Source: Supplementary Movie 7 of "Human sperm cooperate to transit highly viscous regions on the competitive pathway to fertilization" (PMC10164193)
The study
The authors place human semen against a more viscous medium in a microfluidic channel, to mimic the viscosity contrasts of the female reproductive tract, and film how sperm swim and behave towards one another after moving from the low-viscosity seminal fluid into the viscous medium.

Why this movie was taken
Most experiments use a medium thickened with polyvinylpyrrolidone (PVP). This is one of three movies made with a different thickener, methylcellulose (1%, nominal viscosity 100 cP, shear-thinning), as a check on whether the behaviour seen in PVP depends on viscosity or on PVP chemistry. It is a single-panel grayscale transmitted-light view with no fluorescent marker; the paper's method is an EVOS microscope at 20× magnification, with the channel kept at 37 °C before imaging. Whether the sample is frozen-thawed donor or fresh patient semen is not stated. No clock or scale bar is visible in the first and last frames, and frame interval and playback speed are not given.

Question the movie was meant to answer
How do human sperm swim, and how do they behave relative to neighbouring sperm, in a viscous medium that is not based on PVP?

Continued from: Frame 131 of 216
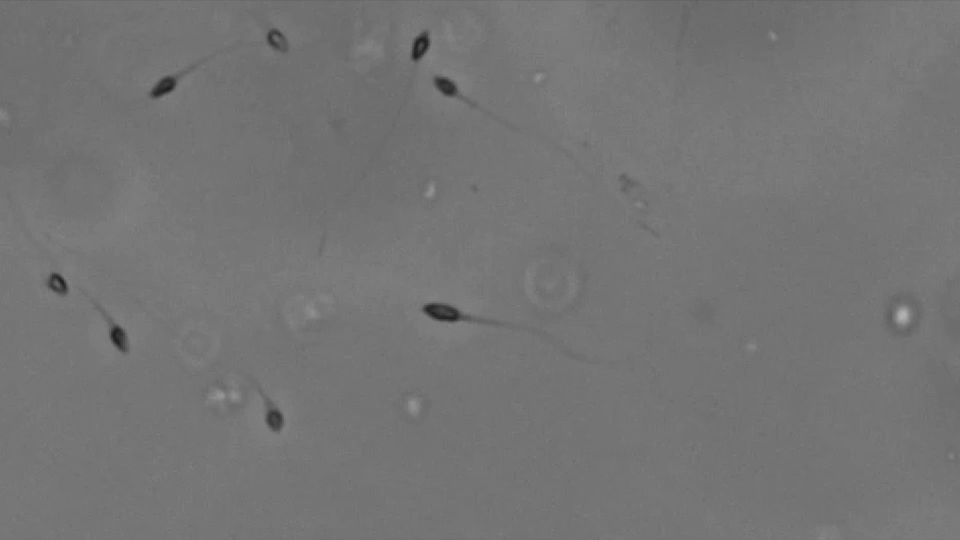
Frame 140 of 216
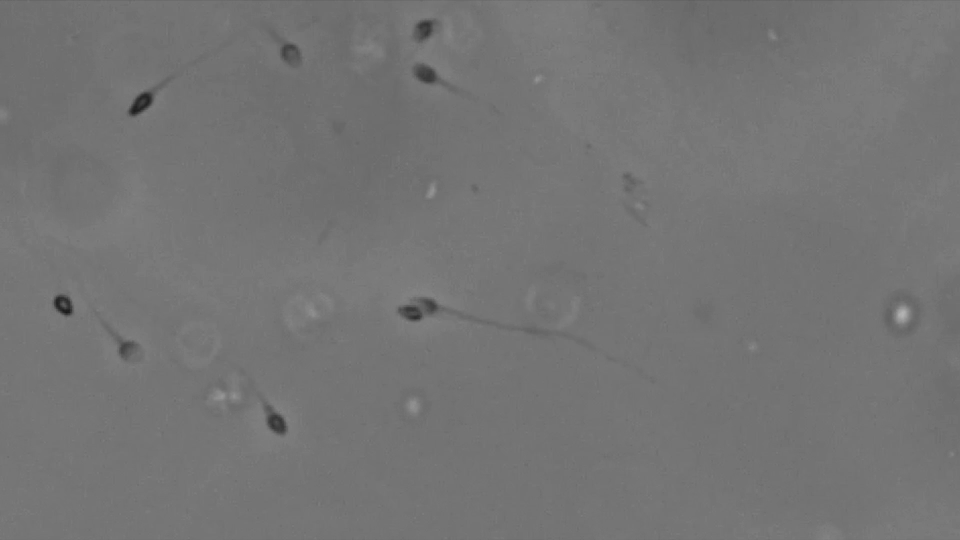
The paired sperm confirm that two cells were stacked in the single smooth profile. As they advance about a head length, the pale seam widens, then a notch appears, and in the last few frames two heads emerge quickly, still overlapping, with one tip clearly ahead of the other. Before the heads closed up, the leading one lay on the opposite side of the pair, so if the same cell still leads, the pair has made about a half-turn round its swimming axis. The stagger could mean the heads slide or hinge along their contact, or that the pair is tilted; flexible adhesion fits either. Both flagella still share nearly one path, now traceable farther and less sharply bent, so closely matched beating is plausible but unresolved.

The left-edge follower keeps its gap while its leader turns broad and pale and it stays dark, so the two roll independently and nothing suggests attachment. The upward swimmer's head swings over, and its proximal tail fades while the distal tip persists, as expected if the cell tilts out of focus. The pair moves no faster than the best solitary swimmers, and the lower-left cell barely advances.

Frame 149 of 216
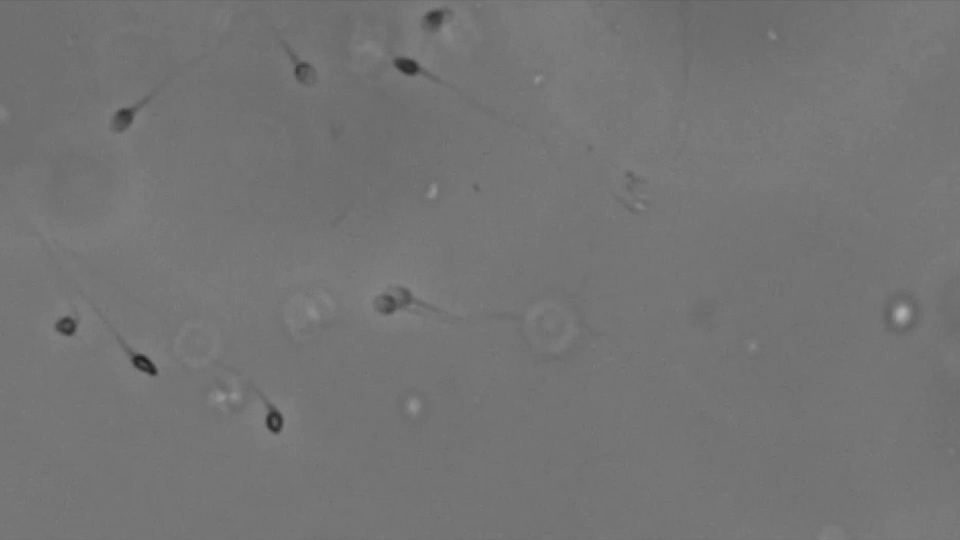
The pair rolls once more, and the turn is fast: over a few frames midway through roughly a head length of travel, both heads go from dark, narrow profiles to pale, rounded discs, probably flat-on. The stagger seen earlier survives this change of view, so one head probably sits ahead of the other along their contact, and tilt alone is less likely. Their flagella separate again just behind the heads while the distal part fades from view, so the single path seen before was overlap or temporary synchrony.

The top-centre solitary sperm goes from broad and pale to narrow and dark and back to broad while advancing, consistent with a half-turn, so single cells can roll as quickly as the pair. It and the top-left cell roughly match the pair's speed.

At the left edge, the follower moves off the line of its leader's now-visible tail on a diverging heading, which weakens the idea that it was following. The lower-left cell only pivots and rolls in place.

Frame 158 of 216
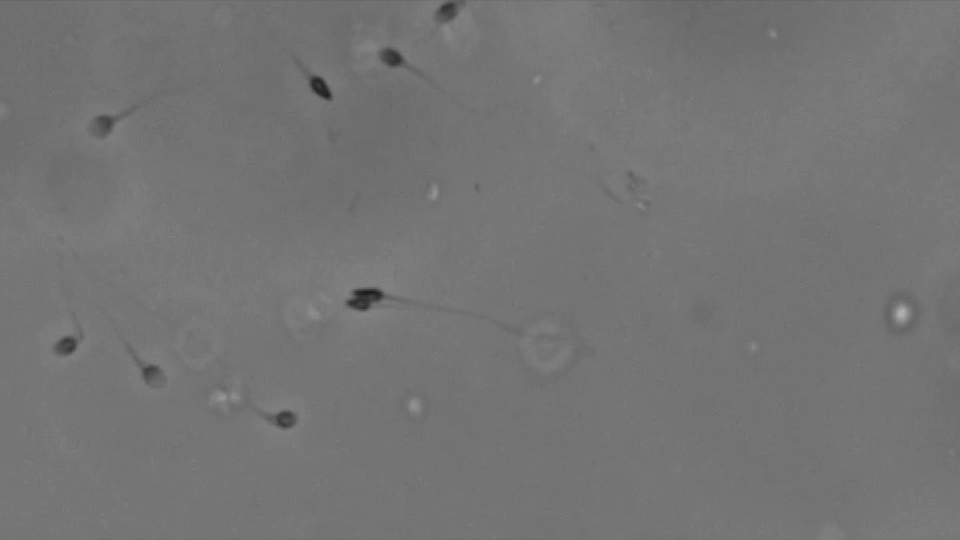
The joined sperm make another rapid shared turn, this time from flat-on to edge-on. In the middle of somewhat more than a head length of travel, both heads change together from pale discs to dark, narrow profiles lying side by side, with a notch between their tips. The same head stays slightly ahead and on the same side of its partner, so the stagger is probably real, but the pair has not turned over: either it rocks back or each head turns about its own axis. The synchrony still favours a flexible adhesion that links the two movements. Two flagella leave the heads and converge into one gently curved path.

Solitary sperm still roll out of step: the top-centre cell turns narrow and dark as the left-edge leader turns broad and pale. The former follower keeps diverging, and its tail comes back into view sharply angled at the neck, the same bend it showed when it entered, so not every proximal tail is straight. The lower-left sperm swings its head sideways with little net progress, which again fits a partly snagged tail. The top-left cell covers roughly three-quarters of the pair's distance.

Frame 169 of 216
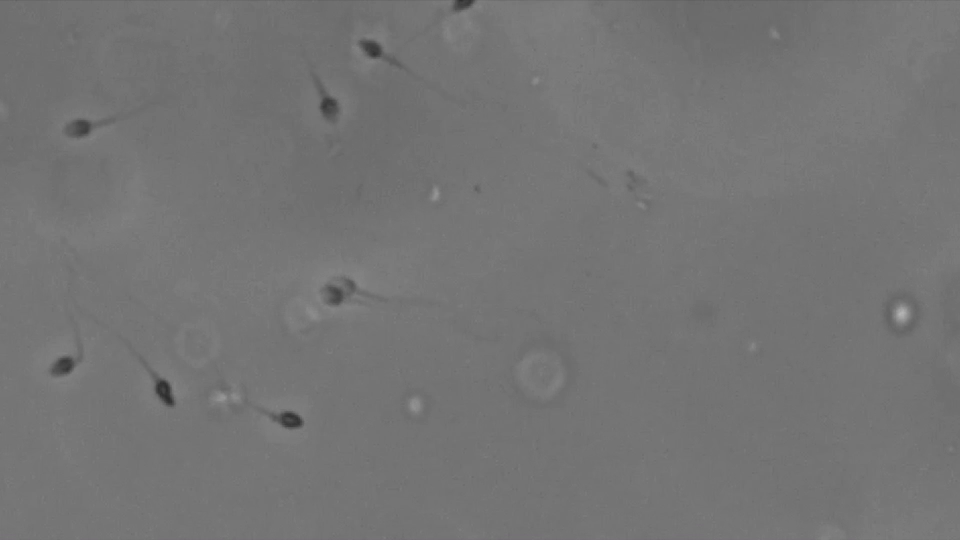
The joined sperm turn again, from edge-on to flat-on. Most of the turn is over early in somewhat more than a head length of travel, after which both heads stay pale and rounded. The same head leads from the same side throughout and partly covers its partner, so the faces have swung from flat to edge and back to flat without the pair turning over. This looks more like rocking, or matched turning of the individual heads, than steady rotation about a common axis. A flexible adhesion would allow it, although no bond can be seen. The flagella separate just behind the heads and fade distally, again showing that their single path was temporary.

The left-edge leader makes the opposite turn later, darkening and narrowing over the last few frames, so rolling remains unsynchronised. The former follower keeps its sharp neck angle while advancing nearly along its tail's axis rather than its head's; having shown the same bend on entry, it probably has a lasting bend at the head–tail junction rather than a passing beat phase. The best single swimmers reach about four-fifths of the pair's speed, while the lower-left cell turns with little progress, still consistent with partial snagging.

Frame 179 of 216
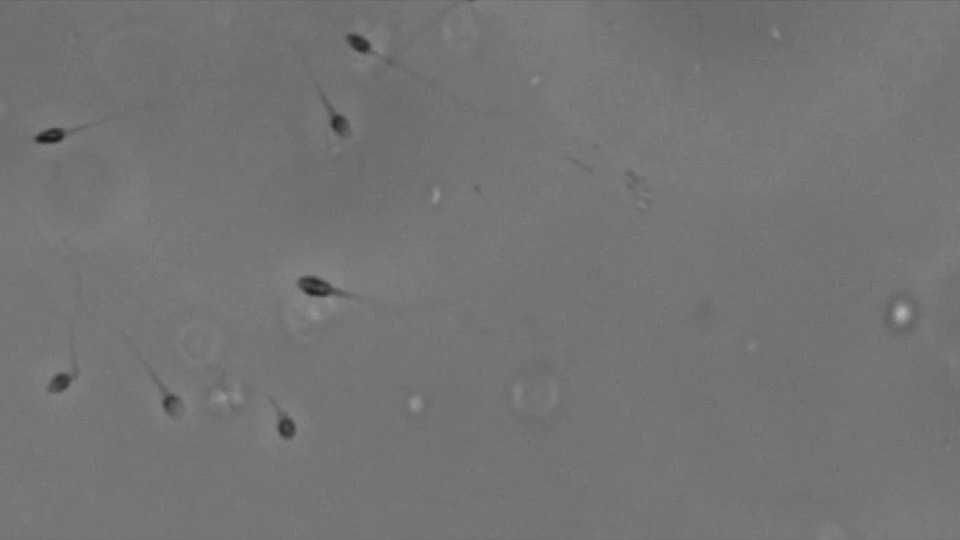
The joined sperm roll back from flat-on to edge-on. Their staggered heads stay pale and rounded for the first half of roughly a head length of travel, then close quickly into one dark, narrow profile as their proximal flagella fall onto a single path. This compact view recurs without the pair breaking up, which fits flexible adhesion turning as a unit, and the tails' apparent merging is probably at least partly overlap. One caution: solitary edge-on heads show a similar pale centre, so the seam I used earlier cannot by itself mark the boundary between two cells.

The left-edge leader turns broad and pale at about the same moment, and the top-centre sperm goes narrow and dark, then broad again, so rolling is still unsynchronised. The top-left cell travels at least as far as the pair. The former follower keeps its bent neck and again advances along its tail axis, while the lower-left cell swings its head sharply around its tail with little progress, still suggesting snagging.

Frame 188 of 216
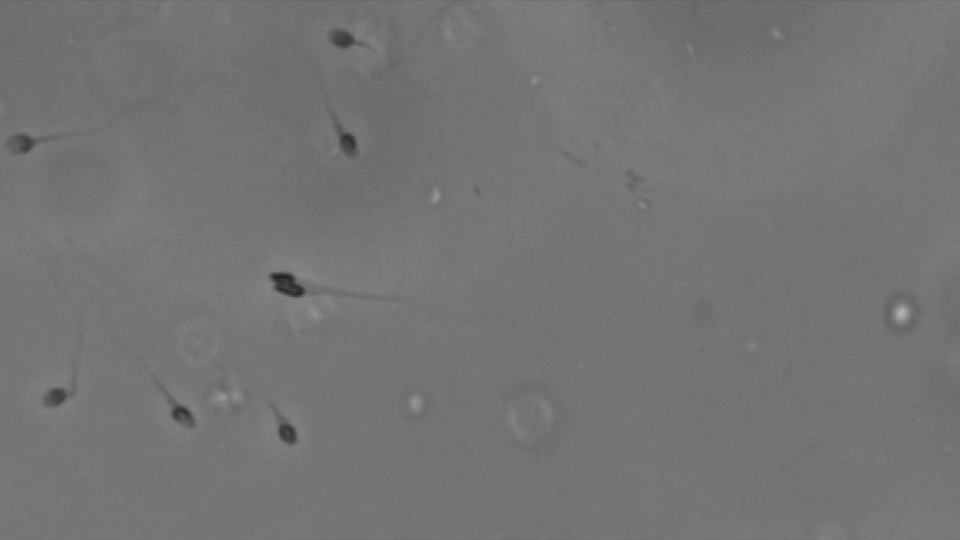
The joined sperm open from one compact profile into two distinct heads, confirming that both cells are still together. The profile stays closed at first, then a notch forms near the front and quickly deepens into two dark, narrow heads lying flank to flank, one slightly ahead, all within somewhat more than a head length of travel. The leading head now emerges on the opposite side of the pair from before the heads closed up. If the same cell still leads, the pair has turned over about its swimming axis, passing through the stacked view; otherwise the partners have slid past each other. Either is possible with a flexible adhesion. Their flagella share one nearly straight path that can now be followed well back, so close alignment is likely but synchrony is unproven.

Solitary cells roll in opposite senses: the top-left sperm turns broad and pale while matching the pair's speed, as the top-centre cell and left-edge leader turn narrow. The former follower keeps its bent neck and advances along its tail axis. The lower-left cell swings its head out and back with little progress, again suggesting snagging.

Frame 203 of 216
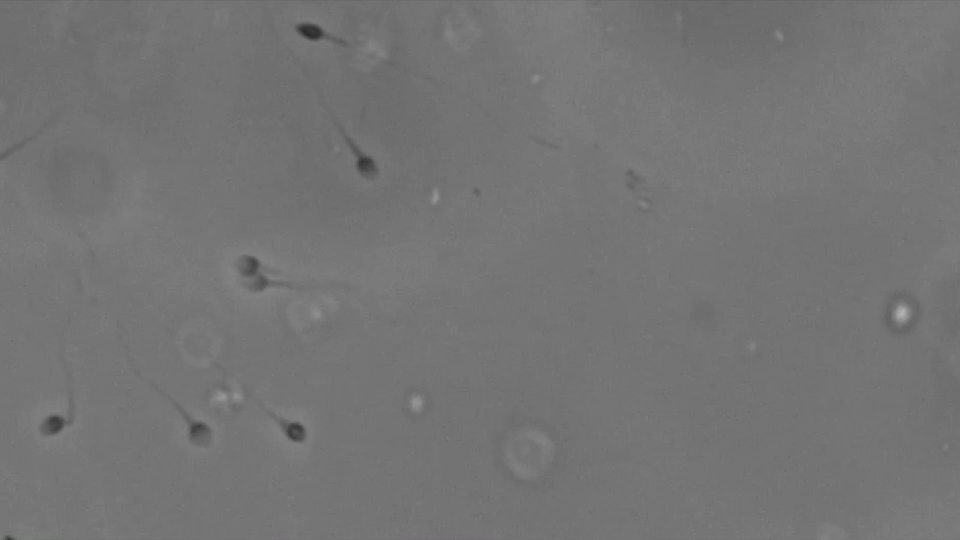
The joined sperm continue to roll: both heads go from dark, edge-on profiles to pale, rounded discs early in the interval, then hold that view for the rest of somewhat more than one and a half head lengths of travel. The same head still leads, and the heads stay in contact while their proximal flagella splay apart, which again favours a flexible adhesion over fluid coupling alone, though no bond is visible.

Single sperm keep their own timing: the left-edge leader and the top-centre downward swimmer turn pale only near the end, as the topmost cell becomes narrow and dark. The pair outpaces these cells, covering nearly twice the leader's distance but little more than the topmost cell's. The leader's tail bends gently, the former follower still advances along its tail axis with a bent neck, and the lower-left cell barely progresses, so its tail is possibly still snagged. The top-left sperm swims out of view.

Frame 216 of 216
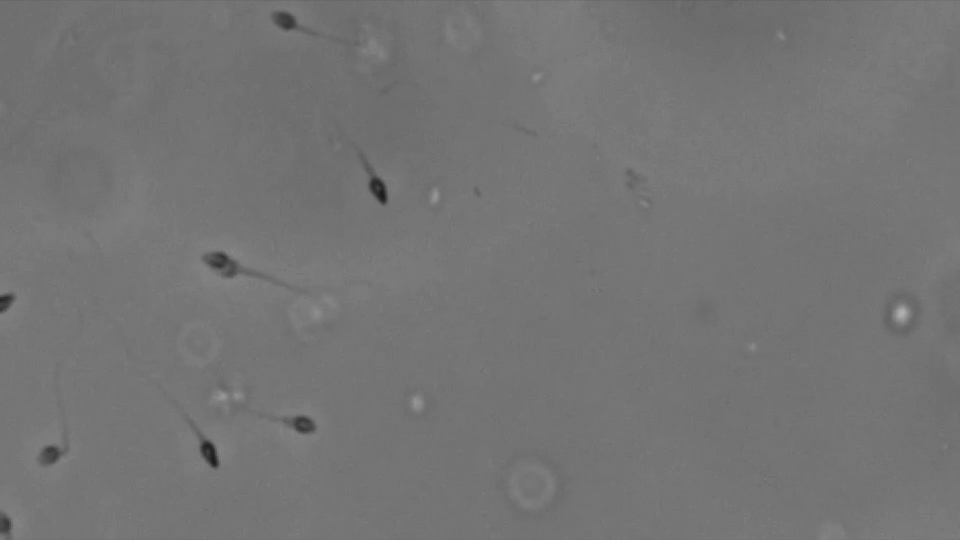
The joined sperm turn once more, from flat-on to edge-on, and end the movie still together. Their pale discs darken and narrow mainly in the second half of more than a head length of travel. The trailing head becomes partly hidden behind its partner as the splayed flagella fall into one path. Repeated turning without separation still favours flexible head adhesion, although no bond is visible.

The left-edge leader and the downward swimmer narrow and darken at nearly the same time, while the topmost cell broadens and pales. These opposite changes argue against focus drift. A short filament far behind the topmost cell advances with it and is probably its distal tail. The former follower keeps its bent neck, and the lower-left cell mainly swings its head beside the debris, still suggesting snagging. New sperm enter at the left edge and the lower left corner, both alone.

In methylcellulose, then, sperm swim, turn and stay together in lasting groups, one of two cells and one of three, so association does not require PVP; no group was seen to form. Most sperm remain solitary, with no common heading. The pair is faster than all but one of the single cells followed, whereas the group of three was slower, so grouping gives no consistent speed advantage.

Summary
Human sperm propel themselves with dynein-driven flagellar waves, using the flagellum's anisotropic drag where inertia is negligible. No time base is given, and nearly half the frames repeat the one before, so times are frame numbers and individual beats are not resolved. From frame 1, sperm swam through the methylcellulose on divergent headings among nearly stationary particles, which excludes bulk flow. Proximal tails were mostly straight and bending was mainly distal, as viscous damping predicts. Heads kept switching between broad and narrow views out of step, so rolling or tilting persisted.

Two groups were already together at the start, although their members were clearly resolved only later. The upper one was three sperm: two overlapping heads that opened apart by frame 29, and a third at another depth, seen as a bright head with its own pale flagellum (clearest near frames 50 and 79–90). It stayed together until its heads left the field before frame 103. The lower group, a pair, stayed together through frame 216 while its flagella alternately splayed and overlapped. Frame 50 shows two heads and two tails, frame 103 overlapping heads, and frame 158 staggered narrow heads. Close encounters, such as the cell behind the upper group, ended in separation.

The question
The movie answers partly. It shows clearly that sperm swim progressively, and that groups of two and three persist, in a medium without PVP (frames 1, 50, 79, 103, 158 and 216). Association therefore does not require PVP; another movie of the set in methylcellulose also shows a lasting pair whose heads alternate between stacked and side-by-side. Most sperm stayed solitary with no common heading. The lower pair averaged about 0.12 head lengths per frame, just below the top solitary cell (0.13) and above the other progressive single swimmers (0.08–0.10). The group of three managed about 0.08, so grouping gave no consistent speed advantage.

No group was seen forming; the movie shows only maintenance. With two groups, no low-viscosity comparison inside the movie and no calibration, it cannot show that viscosity causes association or how often it occurs. Methylcellulose at 1% is also weakly elastic (PMC6197292), and in bovine sperm elasticity rather than viscosity drives clustering (PMC5466690), so the movie does not separate the two.

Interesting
1. The leading head of the lower pair lies on alternate sides (changing near frames 79, 134 and 173), as expected if the pair turns over about its swimming axis. Between frames 140 and 169, however, both faces swing flat, edge-on and flat again without the heads changing sides, so the pair also rocks or the heads turn in place. Flexible adhesion between head flanks could explain this better than fluid coupling alone: bovine clusters held by the fluid exchange members and are not physically bound (PMC5466690). Moderate confidence. Test with faster, higher-resolution imaging, gentle shear or laser tweezers to pull the heads apart, and washed sperm with surface glycans or proteins removed.

2. Single sperm turn rapidly between long-held views (for example, the left-edge leader), so rolling may be intermittent in this polymer. Bovine sperm lose rolling as viscosity or elasticity rises (PMC8387022), and mouse sperm can roll only in episodes (PMC4354980). Confident in the view changes, less so in true rolling. Three-dimensional flagellar tracking in shear-thinning and Newtonian media of matched viscosity would test whether rheology matters.

3. The sperm with a sharply bent neck shows the bend soon after entering (frames 42–66) and again from frame 153 to the end, and advances along its tail axis slightly faster than its former leader. Head orientation may therefore matter little to propulsion here. Confident in the bend and motion, but from one cell; whether it is a structural neck defect is a guess. Test by tracking many bent-neck cells across viscosities and imaging their centrioles and neck.

